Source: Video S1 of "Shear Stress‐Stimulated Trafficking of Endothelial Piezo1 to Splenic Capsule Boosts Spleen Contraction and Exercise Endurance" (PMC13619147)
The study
The authors apply fluid shear stress, the frictional force of flow, to cultured human umbilical vein endothelial cells (HUVECs) and ask how the cells respond. Other parts of the study use exercising mice and human volunteers.

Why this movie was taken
It is part of the basic description of how single HUVECs behave under flow. Membranes are labelled with PKH26, a lipophilic dye (red); free dye can also form small micelles. Cells sit in a flow chamber slide and are imaged live by confocal microscopy. The text links this video to laminar shear stress of 15 dyn/cm². One cell is shown in a single panel. The printed clock runs from -70 s to 152 s; zero is probably flow onset, but the paper does not say so. The methods give 5 s between images. Scale bar 10 µm. No drug or genetic treatment is indicated.

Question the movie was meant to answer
Does the cell's membrane, or the space around it, change when flow is applied, and if so how, when and where?

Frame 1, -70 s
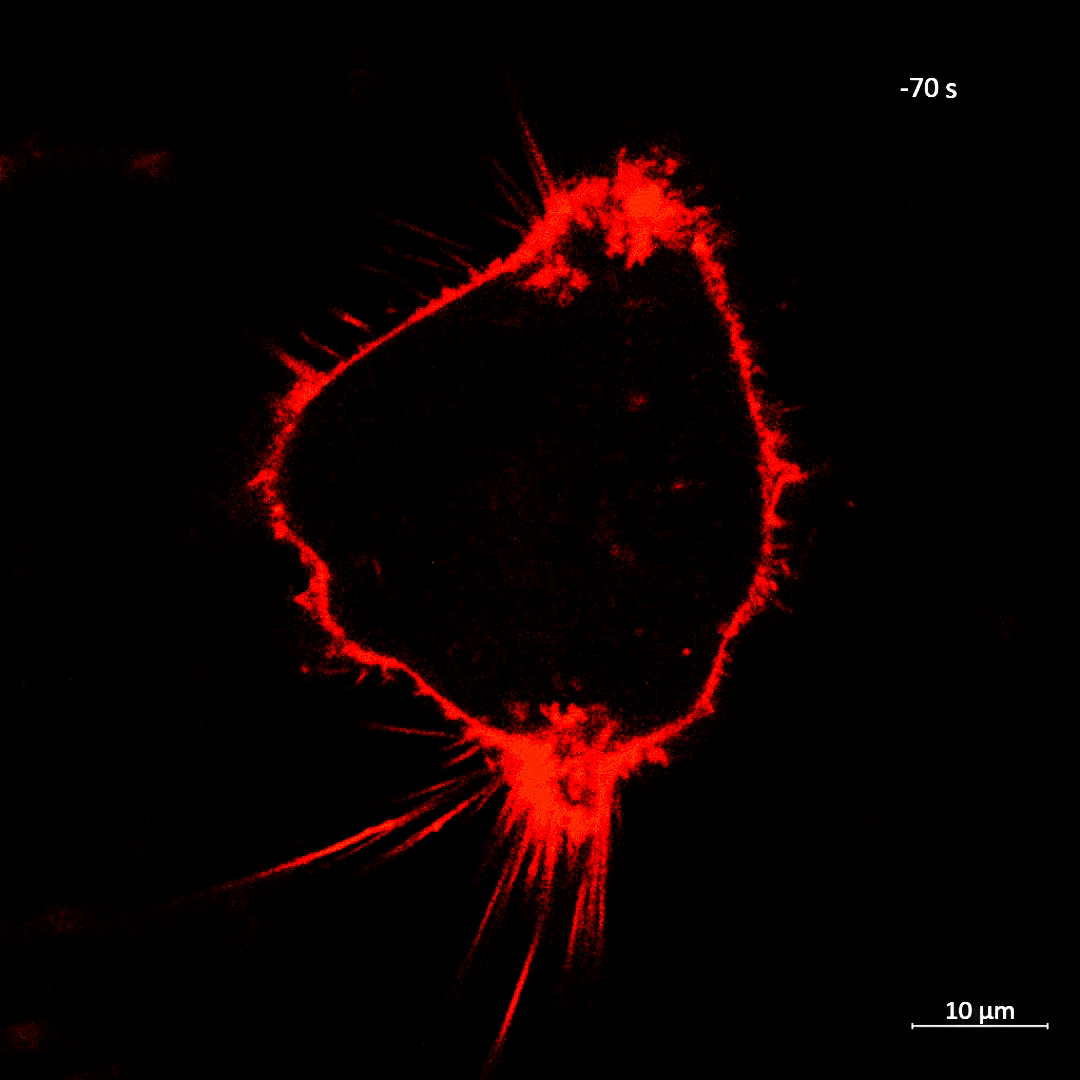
This endothelial cell, a HUVEC, comes from the inner lining of a vein, where blood drags across its surface. Its plasma membrane is a lipid bilayer pinned to a cortex of actin and myosin and anchored to the substrate by integrin adhesions. In other work, endothelial cells sense flow through channels such as Piezo1, the glycocalyx and junctional complexes; in HUVECs, shear of 12 dyn/cm² raises calcium first through Piezo1 and then, more lastingly, through TRPV4 (PMC7948745). Laminar flow at 15 dyn/cm², an artery-like level, will test whether the membrane itself responds, for example by ruffling, retracting or shedding vesicles.

At -70 s, presumably before flow, the cell is attached and isolated, about 40 µm across. PKH26 outlines a continuous membrane, and the few faint spots inside suggest little labelled membrane has been internalised, at least in this optical section. Membrane is concentrated at two opposite ends, probably as ruffles or folds that could serve as a reserve. From one end, straight fibres reach over 20 µm, probably retraction fibres still attached to the substrate, although filopodia are possible; finer ones fringe the sides, and at one corner a short protrusion ends in a small knob. The space around the cell is not quite empty: a speck lies just outside one flank and a few faint, blurred spots lie farther off, probably dye or debris on the substrate. Later bodies could be vesicles, membrane fragments or dye micelles.

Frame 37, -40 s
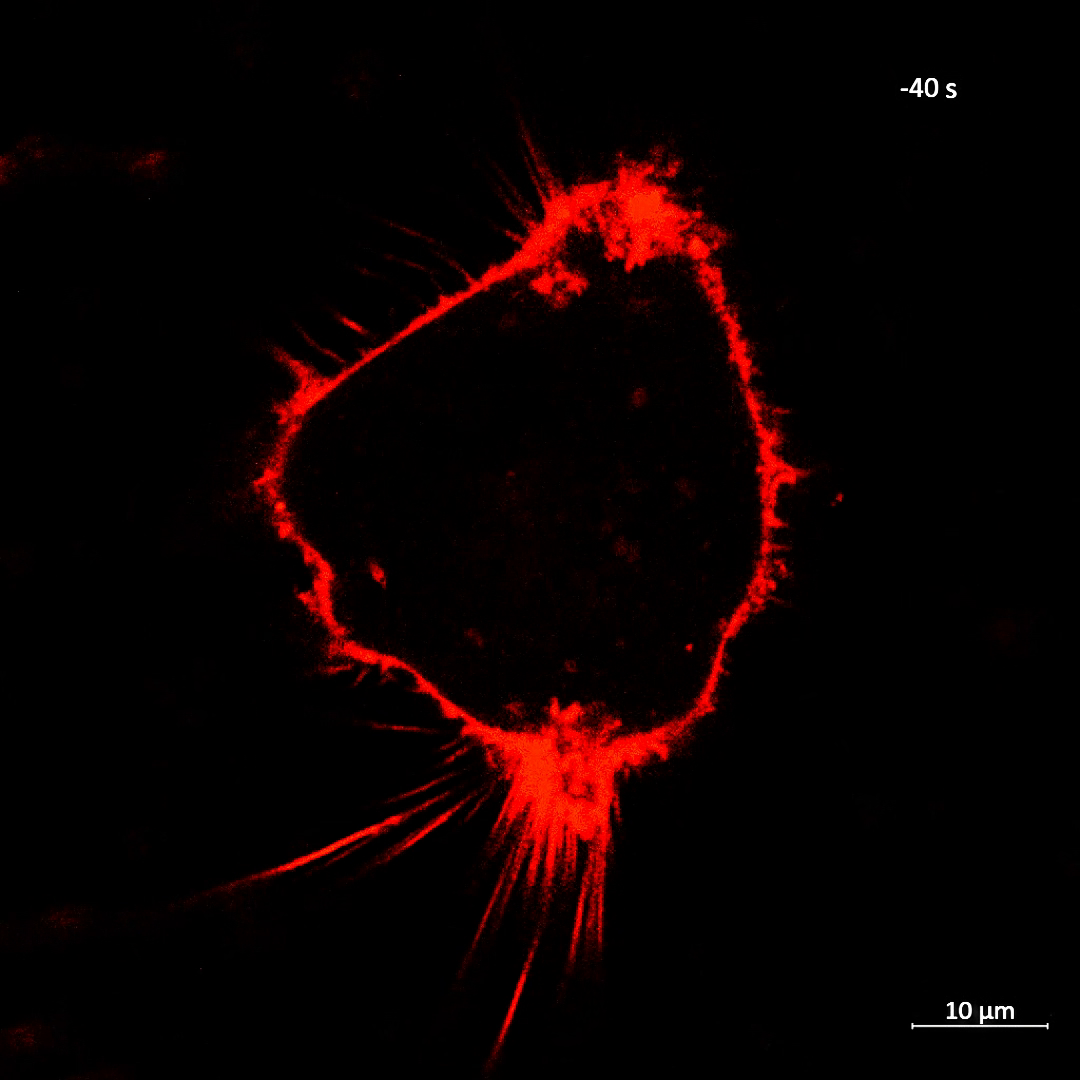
The cell holds most of its attachments but slowly draws in one side, presumably still without flow. The flank fringed with side fibres moves inward by about 0.5 µm over these 30 s while the opposite flank barely moves, and the cell's section shrinks by about 2%. Cortical tension probably slightly exceeds adhesion on that side, and the fringe of thin fibres fits retraction fibres left as the edge withdraws. The long fibres at the end neither lengthen nor retract, which also fits anchored retraction fibres better than growing filopodia.

Small-scale membrane activity continues. At one corner of the same side, a knob-tipped protrusion shortens by more than 1 µm and its knob merges back toward the edge. About 4 µm inside the flank, an elongated PKH26-positive structure brightens by -60 s and then persists; it may be an endocytic compartment or a surface fold that moved into the optical section.

Outside the opposite flank, a speck already present at -70 s drifts about 1 µm toward the cell and brightens. A free vesicle of about 100 nm would typically diffuse tens of micrometres in that time, so this speck is probably tethered, perhaps to the substrate or a fine protrusion. There is no sign of widespread shedding.

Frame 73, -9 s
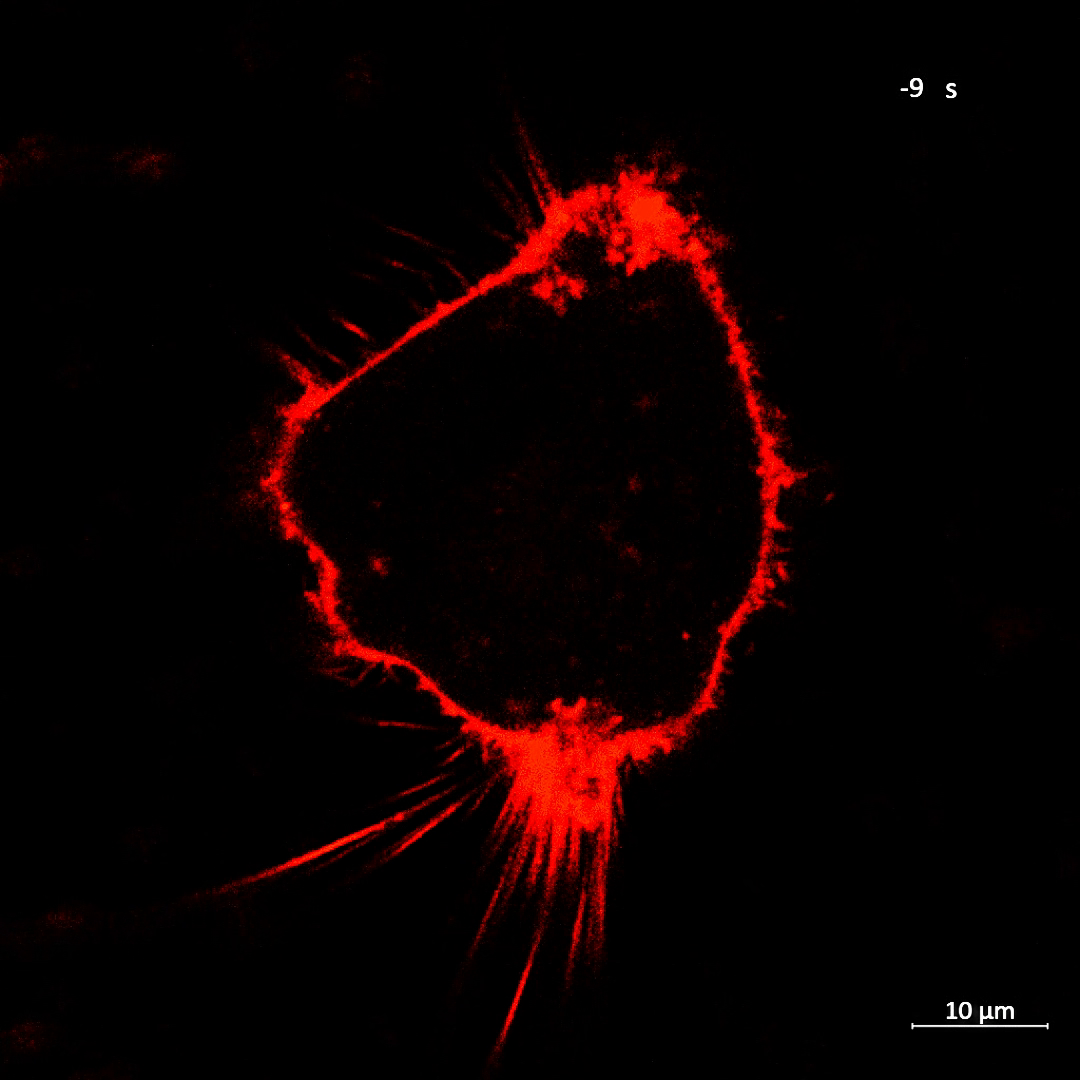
The cell keeps pulling in the same flank, by roughly another 0.3-0.6 µm, and this is the last baseline before time zero. Its section is about 2% smaller again, while the opposite flank and the long fibres keep their place. This slow, one-sided inward creep began before any presumed flow, so it probably reflects local contraction or weakening adhesion. There is no clear spreading, blebbing or sphere formation.

At the corner of the contracting side, the membrane reorganises: the short straight protrusion is replaced by several thin, curved and looping threads by about -14 s. These may be slackened retraction fibres or the edges of a small ruffle.

The elongated PKH26-positive structure inside that flank persists through most of the interval, then looks shorter and dimmer by -9 s. An endocytic compartment could have moved or rounded up, or a surface fold could have flattened; a slight change of focal plane is an equally good explanation.

Outside the opposite flank, the speck creeps about 0.7 µm farther toward the cell, brightening at first and then fading. This slow, directed movement again fits tethering, perhaps to a thin protrusion being drawn in. No new particles accumulate around the cell, so shedding remains undetectable in this plane.

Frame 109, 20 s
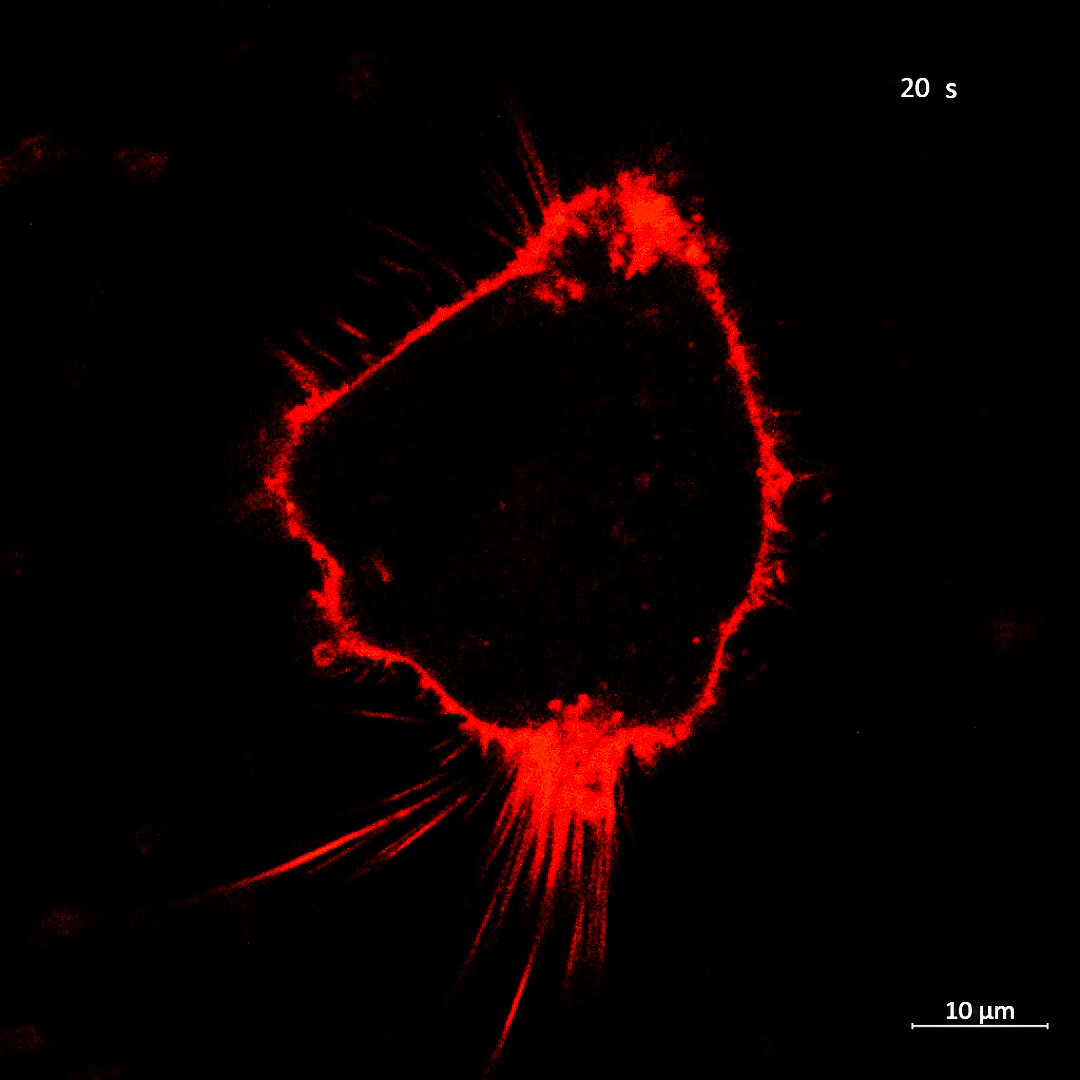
The cell forms a small membrane-bounded structure at one corner as the clock passes zero, the clearest local change so far. At -4 s the curved threads still lie there; by 0 s a compact PKH26-positive knob sits at the edge where they meet, and by 10 s it is a hollow ring about 1.5 µm across, still touching the cell at 20 s. Some curved threads remain just below it. A dim centre inside a labelled rim fits a bleb or large budding vesicle, where membrane separates from the cortex and fills with cytoplasm. The position on thin threads also fits a swelling of retraction fibres: in other cells, raised membrane tension makes micrometre-sized bulges on them within tens of seconds, mostly at junctions (PMC11900186). A curled protrusion or folded ruffle remains possible. Because the change is complete within one image interval ending at zero, flow cannot yet be called its cause, and release is not shown.

Elsewhere the long fibres hold, while the flank with side fibres continues its slow inward creep at no faster pace, so time zero brings no visible jump in contraction. The elongated structure inside the same flank is faintest near zero and lengthens again by 15-20 s, so its dimming was reversible, favouring movement or refocusing over lasting flattening. The medium shows no widespread particle release.

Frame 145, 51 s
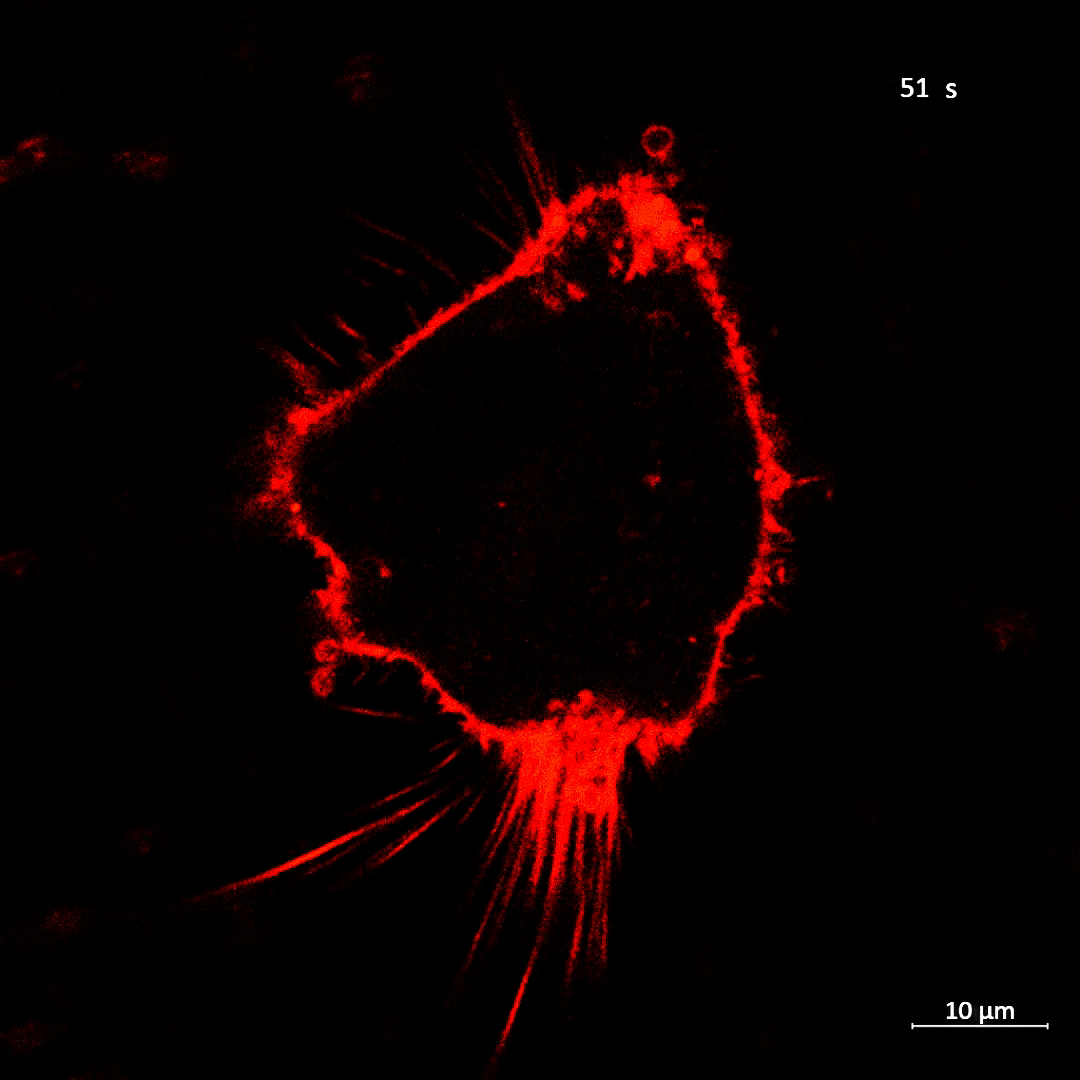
The cell now produces more membrane-bounded spheres at two sites about 46 µm apart, both clearly visible at 35 s. A faint body just beyond the membrane-rich end opposite the long fibres becomes a hollow ring about 2.3 µm across by 41 s. At the corner, a second lobe swells where the remaining curved threads lay at 30 s, beside the persisting first ring. A PKH26-labelled rim around a dim centre favours blebs, swollen retraction fibres or large budding vesicles over dye micelles, and weakens the curled-ruffle reading of the first ring.

Near-simultaneous appearance suggests a cell-wide trigger, perhaps calcium entry or raised tension pushing membrane off the cortex, with the folded end as a ready reserve. The timing fits a response to flow, but haze was already present at that end at 20 s, so a sphere rising into the optical section is possible. Fixed background spots and one spot inside the cell also brighten in this interval, so some focal drift is likely.

All three bodies then stay in place to 51 s. Free spheres would probably be swept away by flow, so they are probably tethered, with release still unproven. The long fibres hold and the side-fibre flank creeps inward by about another 0.5 µm, which is local retraction rather than general detachment.

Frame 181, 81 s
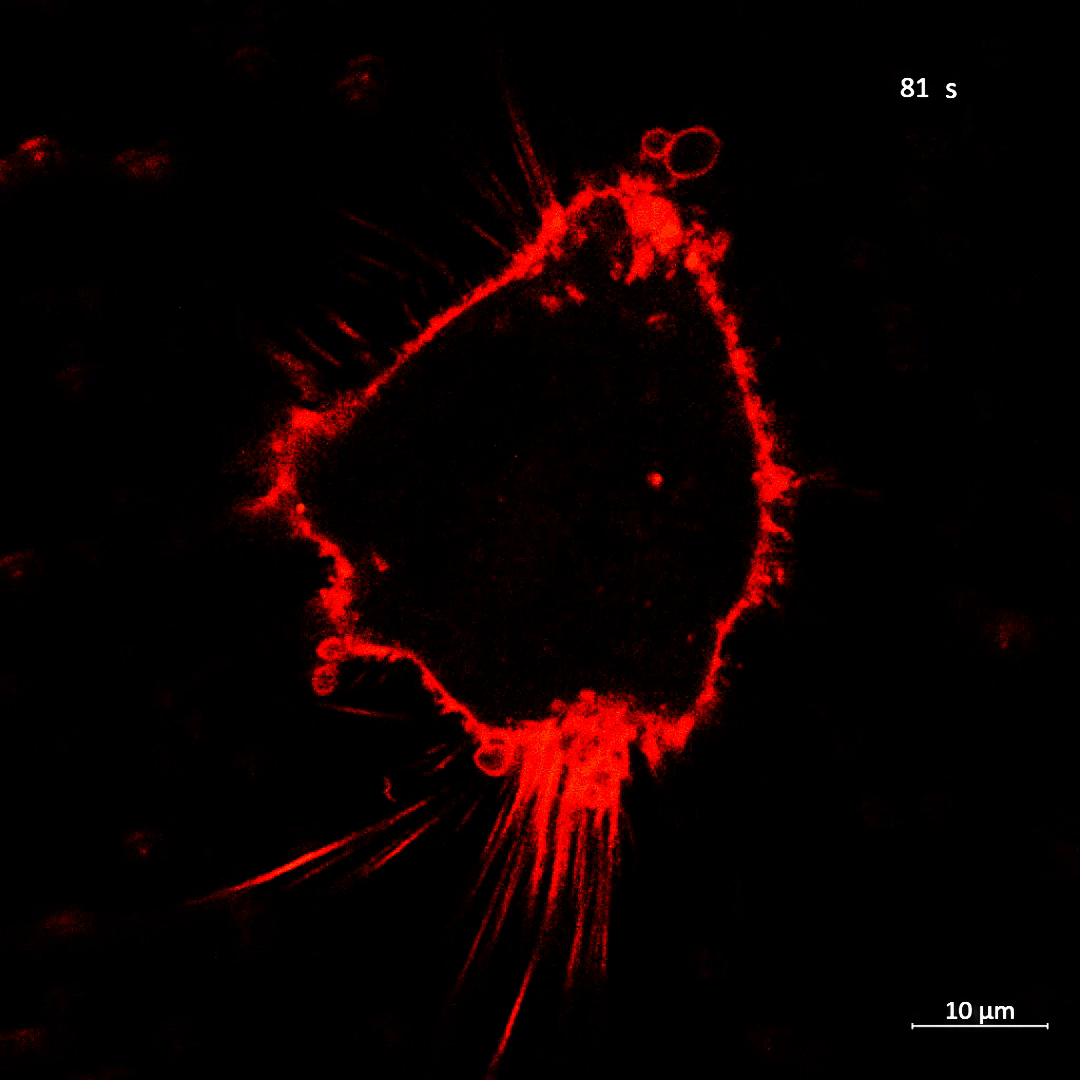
The cell continues to inflate membrane spheres, now including its fibre-bearing end. Beside the older ring at the opposite end, a new ring about 2.2 µm wide appears at 71 s, reaches about 3.6 µm by 76 s and 4 µm by 81 s. At the base of the long fibres, another is visible by 76 s and reaches about 2.4 µm by 81 s.

The large sphere needs more than twice as much surface within 5 s. A bilayer tolerates only a few percent stretch, so true growth would need membrane from folds or through a neck. That favours pressure-driven blebs over detached vesicles, although a sphere rising through the focal plane would also widen.

The older ring touching it shrinks slightly as the new one inflates, from about 2.4 to 2.1 µm. If the two share a lumen, the smaller sphere, which has the higher pressure at equal tension, could drain into the larger; a shift in its height is an alternative.

On the opposite flank, the tethered speck gives way between 61 and 76 s to a thin fibre reaching at least 2 µm farther out. The speck was therefore probably part of that protrusion, perhaps straightened by flow. One curled fragment near the long fibres, seen only at 81 s, could be detached membrane, but release remains unproven. The side-fibre flank keeps creeping inward.

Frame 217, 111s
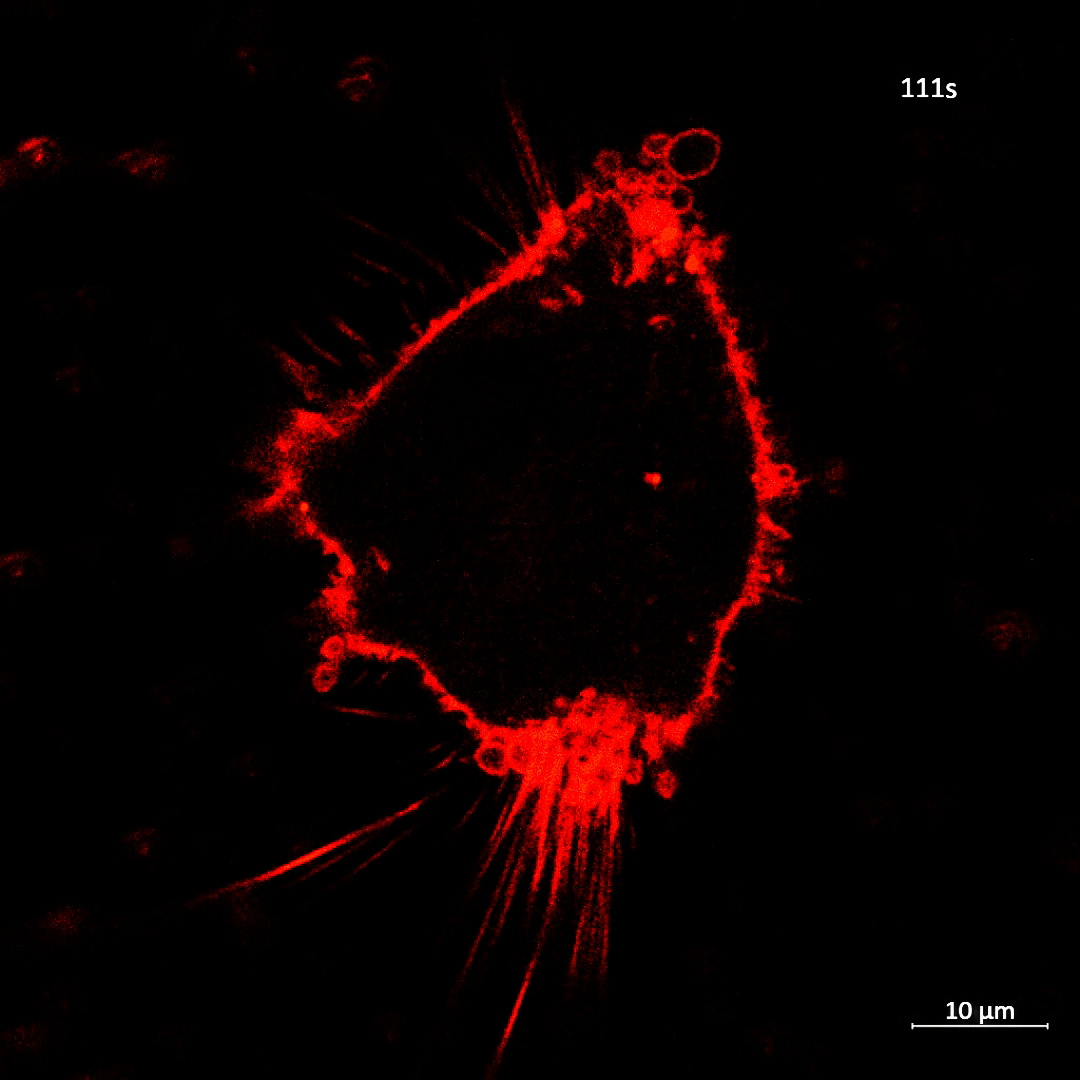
The cell now forms many small spheres while an early one shrinks. From about 91 s, new PKH26-rimmed bodies of roughly 1-2 µm appear beside the membrane-rich end and at the far side of the long-fibre base, and a hazy one grows on the flank opposite the side fibres; by 111 s both ends carry clusters. The largest ring stays near 4 µm, so its inflation has stopped, perhaps because pressure equalised or its membrane supply ran out. The first ring at the same end narrows from about 2.1 to 1.3 µm, through retraction, drainage into its larger neighbour or movement out of the optical section. Because adjacent spheres change in opposite ways, a simple focus shift does not explain them all. Blebbing favours the folded ends, probably where spare membrane or weak cortex attachment makes it easiest.

The thin fibre that had extended from the opposite flank fades and shortens until it is barely visible at 111 s, so its extension was temporary. Outside the side-fibre flank, a very faint body appears several micrometres from the membrane by about 101 s and stays put; its origin is unseen.

At 91 s only, a wavy thread about 8 µm long with a terminal knob lies among the long fibres. This may be a membrane tether swept through the plane by flow, and the earlier curled fragment could have been part of something similar. A passing detached fragment remains possible, so release is unproven.

